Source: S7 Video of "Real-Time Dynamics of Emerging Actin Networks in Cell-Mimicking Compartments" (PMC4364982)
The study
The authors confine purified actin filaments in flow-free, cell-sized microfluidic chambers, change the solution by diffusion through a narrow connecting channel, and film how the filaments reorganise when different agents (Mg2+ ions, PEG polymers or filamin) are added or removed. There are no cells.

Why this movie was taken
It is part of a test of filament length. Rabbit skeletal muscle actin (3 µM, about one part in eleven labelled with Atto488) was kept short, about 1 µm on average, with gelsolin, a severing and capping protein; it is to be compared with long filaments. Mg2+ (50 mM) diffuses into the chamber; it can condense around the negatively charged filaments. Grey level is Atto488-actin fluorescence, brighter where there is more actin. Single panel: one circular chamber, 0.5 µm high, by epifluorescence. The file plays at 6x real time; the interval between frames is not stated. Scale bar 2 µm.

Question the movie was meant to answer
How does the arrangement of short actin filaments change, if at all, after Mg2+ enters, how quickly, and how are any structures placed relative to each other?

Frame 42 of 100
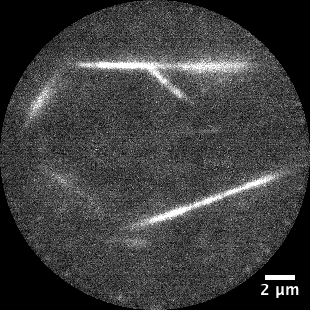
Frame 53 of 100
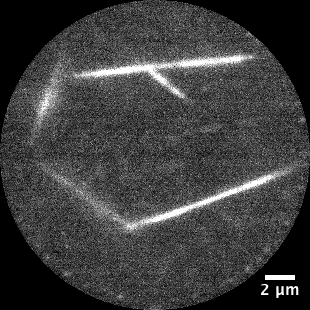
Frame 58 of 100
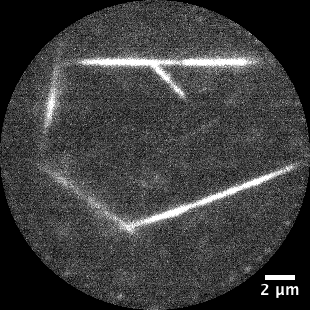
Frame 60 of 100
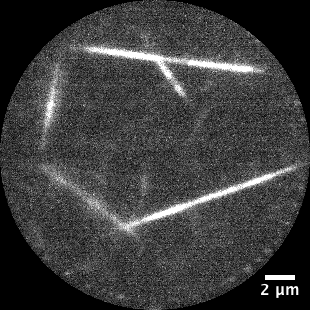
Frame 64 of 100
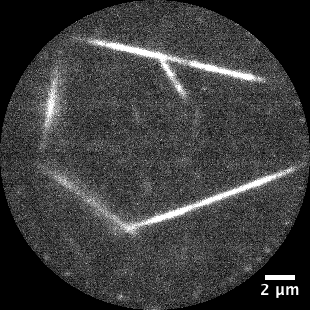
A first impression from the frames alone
A thin rod rotates through nearly all angles while its centre stays in one place, as if held at a mid-point pivot. Seen: in nearly every sheet frame from about 37–42 on, a faint rod lies at almost the same spot. By eye its centre stays within roughly 0.5–0.7 µm for about 60 frames, while its orientation goes from near horizontal (42) to steep (63–64), back to shallow (67–71), steep the other way (85) and over again (97–100). It does not follow the Y's branch tip, which moves by a comparable amount. The other two small rods act as internal comparisons: the second middle rod and the rod outside the V both rotate and also wander about 2–3 µm in fewer frames. Established: a free thin rod that has time to turn through large angles should also translate by a distance comparable to its length. Inference: this rod is probably held at one point near its middle, perhaps by a Mg2+-bridged contact with floor or ceiling, a gelsolin or dye aggregate, or a crossing filament too faint to see. The notes called it either free or tethered to the branch; a mid-point pivot fits better than both. If so, surfaces can capture bundles at single points, giving another reason why merging stalls. It is faint, so identity between frames is not certain.

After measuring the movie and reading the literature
A small actin rod swivels about one point
After magnesium bundles short actin filaments, one faint small rod swings through about 170-180 degrees around a point that does not measurably move, as if stuck there, and a second rod seems to do the same for a while.

What holds the rod was not tested, and no other movie gave a measured repeat (0 of 5). With that said, the central observation stands for one rod.

When Mg2+ bundles short actin filaments, small rods should drift by Brownian motion. The first reader noticed a faint rod that turned but stayed put. In 49 of 64 frames it scores above anything found in blank background. Its centre is not fixed: it moves on an arc around a pivot about 0.6 µm from the centre of the bright part. Scatter about that pivot is 0.17 µm against 0.42 µm for the centre; no shuffle of the angles approaches this, and both halves of the record give the same point. Synthetic free rods give no such arc, while synthetic pivoting rods give the same residual, although only 18 and 20 of 55 passed threshold. With a looser threshold the scatter rises to 0.24 µm. The faint rod extends about equally either side of the pivot, one half dimmer, so a mid-point pivot is plausible, but an end-held bundle with a dim tail is not excluded.

A free rod of this size should wander 8-12 µm in 36 s, taking about 0.6 s per frame from Fig 3a. This one does not. Its turning from frame to frame is near the thermal value, but over 20 frames it turns much less than free rotation predicts, as friction or a hinge at the contact might cause.

The reader's comparisons do not hold. The second rod also pivots, about its end, in frames 69-94 (0.20 against 0.64 µm), then leaves; that window was chosen after seeing the data, and adding two frames spoils the fit. The third rod is too faint to track. The Y's branch tip is nearly still, so the absence of correlation with it only weakly excludes a tether; the 2.2 µm gap and sharp pivot argue more strongly.

Attachment to floor or ceiling is the best explanation (about 70%), inferred and not seen. A taut unseen filament remains possible. Mg2+ bridging is unproven. A small rod in the PEG movie S11 seems by eye to swing about one end, but the fit there was negative.

I did not find this described in the paper, which reports PLL-g-PEG treatment against wall interactions and shows the rod at two angles in Fig 3a without comment. Thermal swivelling of pinned bundles is known, for example microtubule bundles at spindle poles (PMC6533735). This is an ordinary case of point attachment, a caution that not every bundle here is free. That it stalls merging is conjecture.

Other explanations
1. Free rod, still by chance: contradicted by the injection control and diffusion estimate, <2%.
2. Different rods passing through one spot: 15 of 64 frames fall below threshold, with gaps around 47-50 and 69; for one rod, the same pivot and similar profile in both halves. About 5%; the point would still be a capture site.
3. Tether to the branch tip by an unseen filament: pivot-tip correlation r = 0.09 and 0.26, separation about 2.2 µm. The tip hardly moves, so this test is weak. About 8%.
4. Caught on a taut, unseen crossing filament: not tested and not excluded, about 15%.
5. Detection artefact: free injected rods give no arc, <1%.
6. Mid-point or end pivot: p lies near the middle of the whole faint length but 0.6 µm off the bright centre. One rod held near its middle about 65%, bright bundle held near its end with a dim tail about 35%. The template meant to settle polarity failed.

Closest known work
Nearest, opened: PMC6533735. Microtubule bundles pinned at one end at the spindle pole pivot by passive thermal angular diffusion (4.5 deg²/s). Same: pinned stiff bundle swivelling. Differs: in cells, known anchor. What is left as new: one measured case (plus one probable) of a Mg2+-formed short-filament actin bundle doing so in a passivated chamber.
PMC4556452 (opened): Mg2+-bundled actin on pillars with deliberate NEM-HMM attachment; passages found do not treat isolated swivelling rods.
PMC3281059 (opened): Mg2+ bundles staying attached to nanofibres coated with a nucleation-promoting factor.
PMC4364982 (source, opened): same movie, effect not found described.
PMC12056559 (not opened, abstract only): simulated, motor-driven pinned filaments.
Established knowledge, not looked up successfully: swivelling of filaments about single surface-bound motors.

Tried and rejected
Asymmetric template with 360-degree polarity: polarity often flipped between frames and its injection control recovered only 5% within 4 px, because the branch lay inside the window; not used.
First branch-tip correlation repeated with a better tip measure; both near zero, but weak because the tip hardly moves.
Rod B over the whole of 69-96: no useful pivot (0.61 against 0.65 µm); only the windows 69-90 and 69-94 give 0.20 µm.
Rod C and the S10 rod: not trackable; S11 fit negative.
Injection control: only 18 and 20 of 55 rods passed threshold.
Not run: refit of S11 in a wider window, free-angle reflection of walls, and any test of contact with floor or ceiling.

